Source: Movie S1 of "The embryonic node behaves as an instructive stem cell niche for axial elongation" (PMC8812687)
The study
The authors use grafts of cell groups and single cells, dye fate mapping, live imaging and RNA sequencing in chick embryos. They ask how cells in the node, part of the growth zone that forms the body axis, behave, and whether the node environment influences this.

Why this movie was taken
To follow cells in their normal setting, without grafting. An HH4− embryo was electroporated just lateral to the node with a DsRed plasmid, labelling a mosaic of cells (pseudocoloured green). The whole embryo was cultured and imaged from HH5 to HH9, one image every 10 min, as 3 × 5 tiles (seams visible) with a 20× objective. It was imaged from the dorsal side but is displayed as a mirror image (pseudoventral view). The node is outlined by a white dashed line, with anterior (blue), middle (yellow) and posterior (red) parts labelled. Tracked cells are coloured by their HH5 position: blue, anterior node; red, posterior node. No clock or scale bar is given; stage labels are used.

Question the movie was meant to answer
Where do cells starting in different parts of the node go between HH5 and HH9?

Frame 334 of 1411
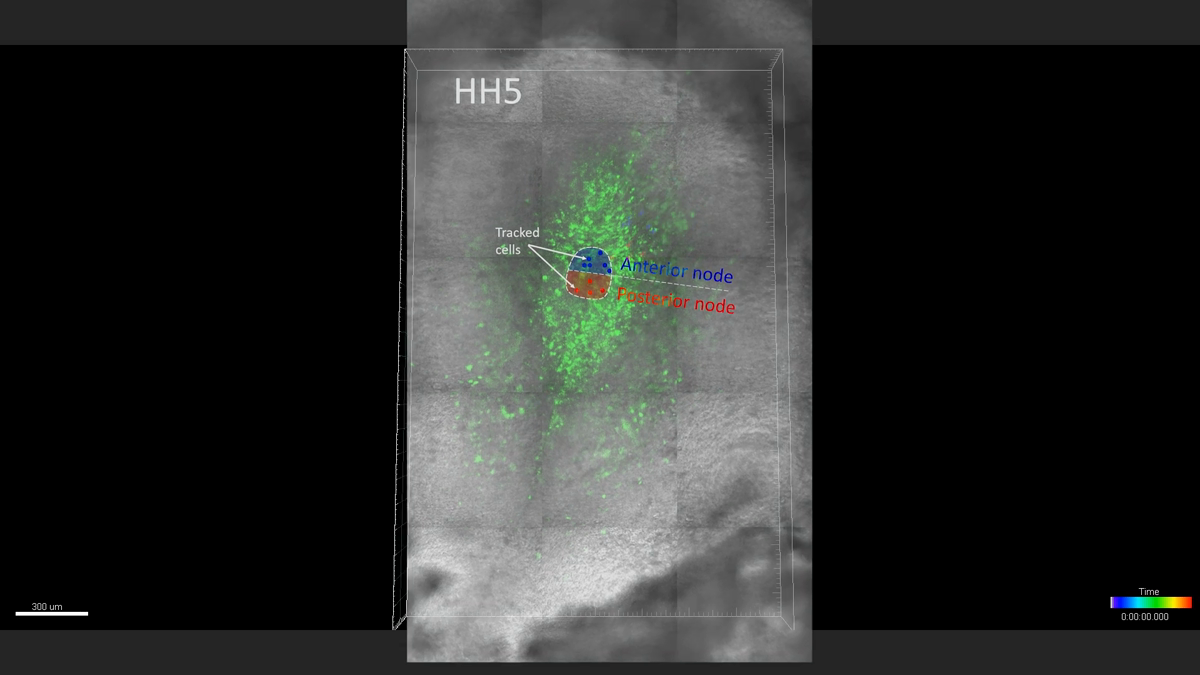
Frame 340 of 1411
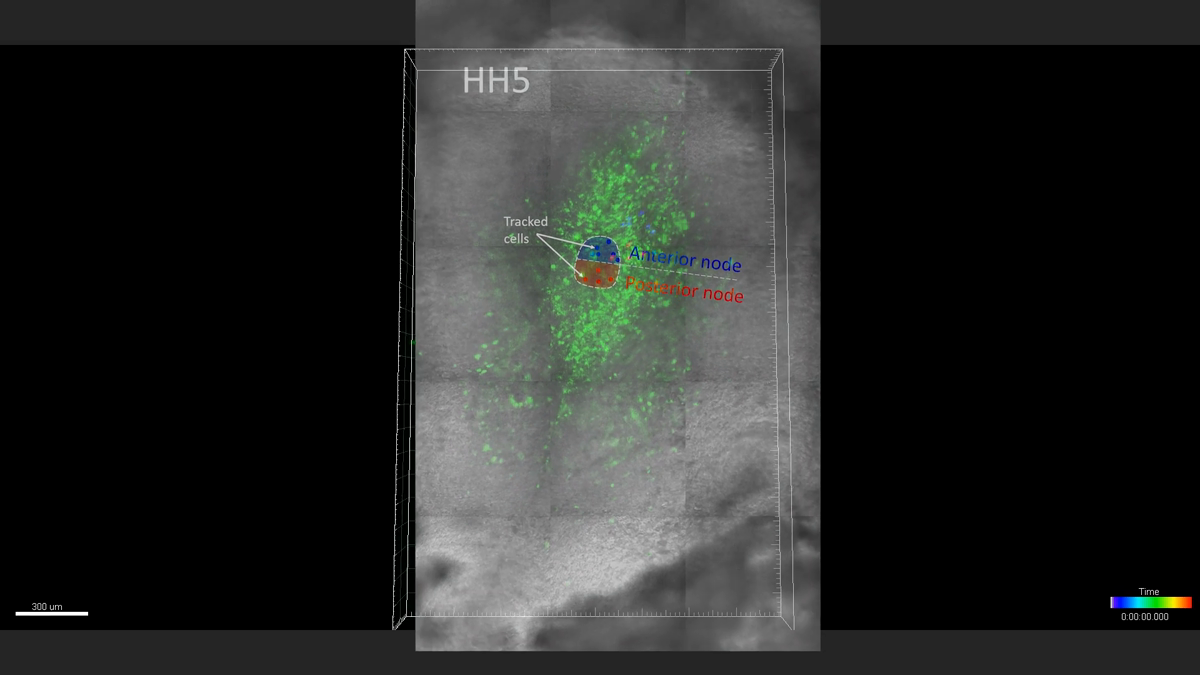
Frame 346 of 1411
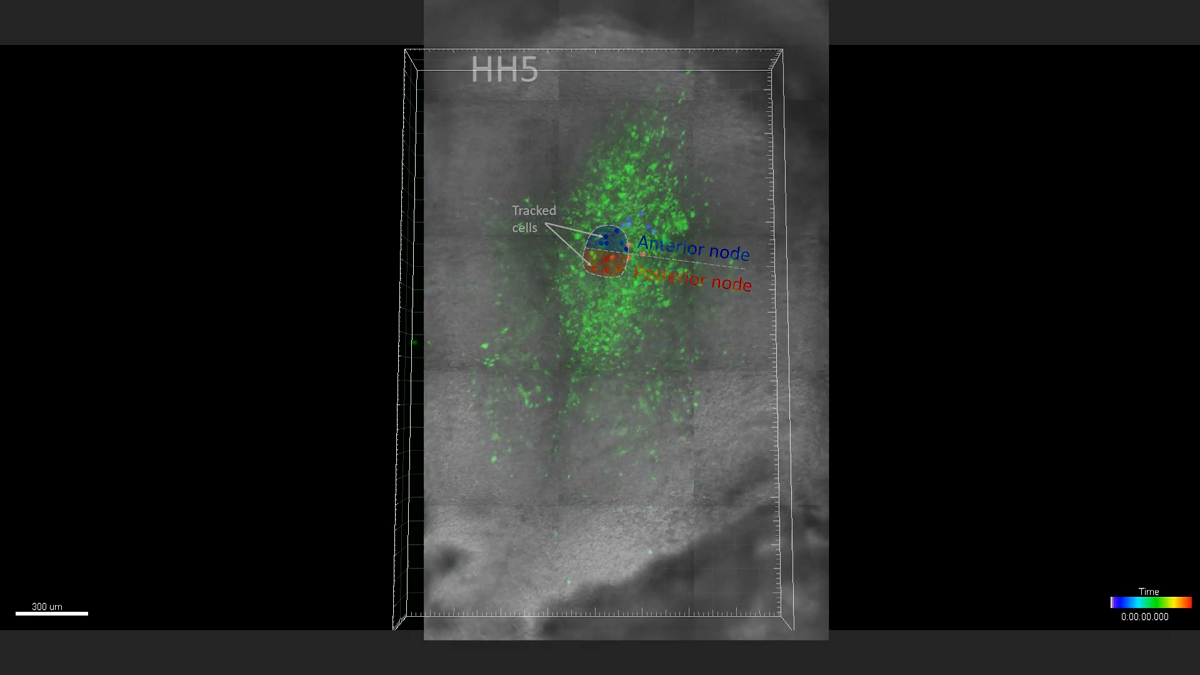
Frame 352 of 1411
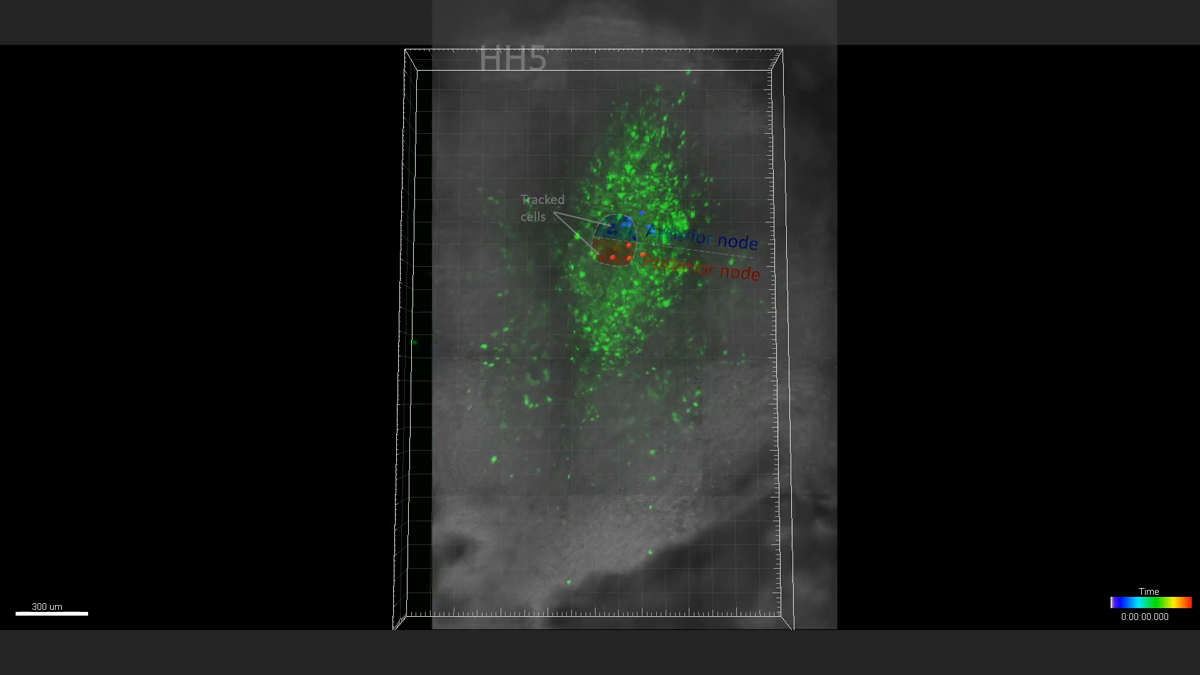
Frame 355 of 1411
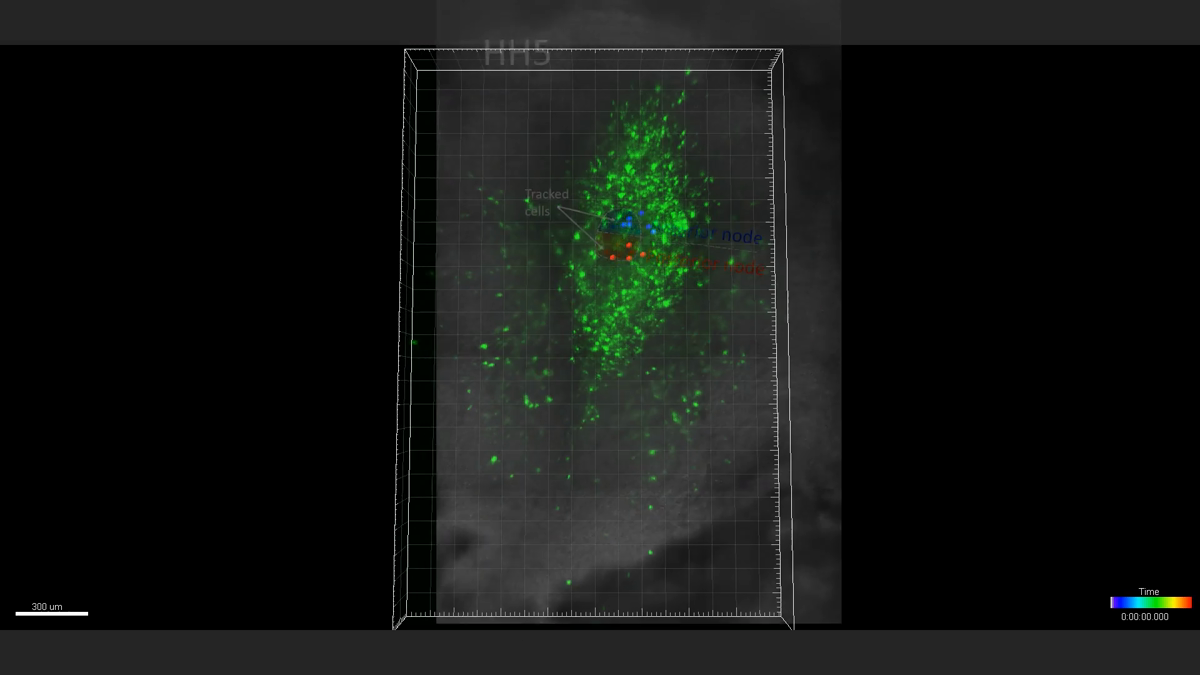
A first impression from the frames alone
A middle territory opens between the two groups, and its cells have no known origin. At HH5 the groups lie about 55 µm apart in a node drawn with two parts. By 10 h the nearest anterior cell is about 150 µm ahead of the nearest posterior cell, and the final outline has a middle part with no tracked cell inside it apart from one posterior cell at its border. The tissue there must come from stretching, from intercalation of cells that began between the groups, or from entry from the side. The movie labels cells lateral to the node but tracks none into this part, so its supply is unexplained. It could be a transit zone between resident and departing cells.

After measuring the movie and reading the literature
Node's middle gap reflects general midline narrowing
In one chick embryo the tracked front and back cells of the node move apart as the midline narrows and lengthens, and the part between them is not special: all three parts of the late node appear, in a flattened view, to draw tissue in from a band nearly three times wider.

The test that would settle where the middle node comes from, following cells layer by layer, cannot be run on this flattened movie of one embryo. What can be checked is movement in projection.

The separation is real. Using the movie's scale bar and clock, the gap between front and rear tracked cells grows from 55 to 151 µm in image y, or from 82 to 161 µm along the final body axis. It first closes to 42 µm at 3 h and opens mainly after 5 h. These values rest on 4 of 4 rear cells and 5 of 6 front cells. The sixth track vanishes at about 7.5 h next to the hindmost front cell; carried forward, it would end level with that cell, so the gap probably stands.

Nothing marks the gap out as a territory. The front group itself lengthens from 70 to 497 µm while the rear group narrows about threefold. The front-rear gap is only third largest of the six spacings along the row at 10 h. The 'middle' is a convention, one of three equal parts in the authors' HH8 map, and its lack of tracked cells reflects which cells were chosen.

The reader was right that its origin is not traced. Optical-flow backtracking, checked on cells not painted in that playback, returned rear cells within 2-8 px but front cells only within 13-30 px. It places the source of the middle on an inverted U around the rear cells. A fifth to a third comes from the original gap and 57-61% from outside the drawn HH5 outline, or 45-77% if that outline is moved by 12 px. The rear node supplies 0-1% of its own seeds to the middle.

The decisive control goes against a special supply. The front third traces 41-58% outside, and the rear third 53-63%. The whole midline is narrowing, or layers above and beside the node are converging over it. The source paper says entry at node level ends by HH4+ and shows HH4+/5 lateral epiblast becoming neural plate. Convergence and extension of the chick midline is already described, although anterior streak epiblast is reported to converge little.

The proposed transit zone is in the source: HH8 middle cells reach the axis and chordoneural hinge but not the caudal node, and transition zones are discussed. Figure S5 shows the gap unmeasured. What is left as new is the gap's time course and a coarse backward map.

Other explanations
1. Pure stretching of the original gap (the reader's refuter). For: forward seeds from that strip reach the middle in 37-50% of cases, ending on average at its front. Against: only 21-33% of the projected middle area traces back there. Partly right; about 10% as the sole source.
2. Cells specifically entering the middle node from the side after HH5. For: flank seeds reach the middle in 15-39% of cases; the paper accepts recruitment from the streak during regression. Against: anterior and posterior thirds show the same outside share; the paper states node-level ingression ceases by HH4+ and its Fig. 4A,B shows HH4+/5 lateral epiblast becoming lateral neural plate; depth is not available. About 10%.
3. Resident posterior cells feed the middle. For: 1 of 4 red cells lies at its border; HH8 posterior DiI also reaches notochord. Against: seeds from the posterior node reach the middle in 0-1% of cases by 10 h. About 10% as main source in this window.
4. Selection and drawing. Tracked cells were chosen and the thirds are imposed, which fully explains 'no tracked cell inside' and 'two parts become three', but not the measured separation.
5. Flow error or mixing of layers. Flow error alone is unlikely for the lateral spread given the red controls; it may shape the front edge. Layer mixing cannot be excluded and would explain why all three thirds look alike.

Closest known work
Nearest: PMC8812687 (source, opened). Same: anterior cells disperse, posterior cells stay, HH8 middle cells leave later, transition zone discussed. Left as new: the gap's time course, and a coarse backward map from the HH9 thirds to HH5.
PMC13192143 (chick organizer review, passages opened). Same: its Fig. 4 legend states convergence-extension of midline epiblast and chordamesoderm elongates and narrows the embryo; the node takes in some streak cells. This already supplies the mechanism I favour. Differs: no node thirds.
PMC8260230 (Guillot 2021, passages opened). Same: chick epiblast tracked from stage 4+HH. Differs and cautions: anterior streak epiblast shows limited convergence toward the midline.
PMC10497457 (review, passages opened). Same: node-level ingression ends by HH4+; longer-term residents posterior. Differs: no origin of the middle.
PMC6340148 (mouse, passages opened). Same: crown descendants lie more posteriorly than those of the whole node. Differs: mouse, DiI.
Mathis 2001 and Charrier 1999 were seen only as citations.

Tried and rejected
A dot/track mismatch was suspected of misplacing the middle; tile-wise registration showed smooth rescaling, so this was rejected apart from one omitted and one added dot. A special side supply to the middle was tested against the other two thirds and not supported. Loss of a blue track as the cause of the gap was tested and judged unlikely. Larger flow windows were trusted less because unpainted errors rose to 25 px (red) and 53 px (blue). Forward flow in the second playback failed for some blue cells (up to 78 px). The split of the source into drawn anterior and posterior halves failed, because the two halves merged into one region; only inside/outside is used from that run. Labelled maxima (6-7 in the middle, 57-67% traced outside) are too few and not identity-checked. One flow run returned nothing and was repeated. Still stretches without motion were excluded.

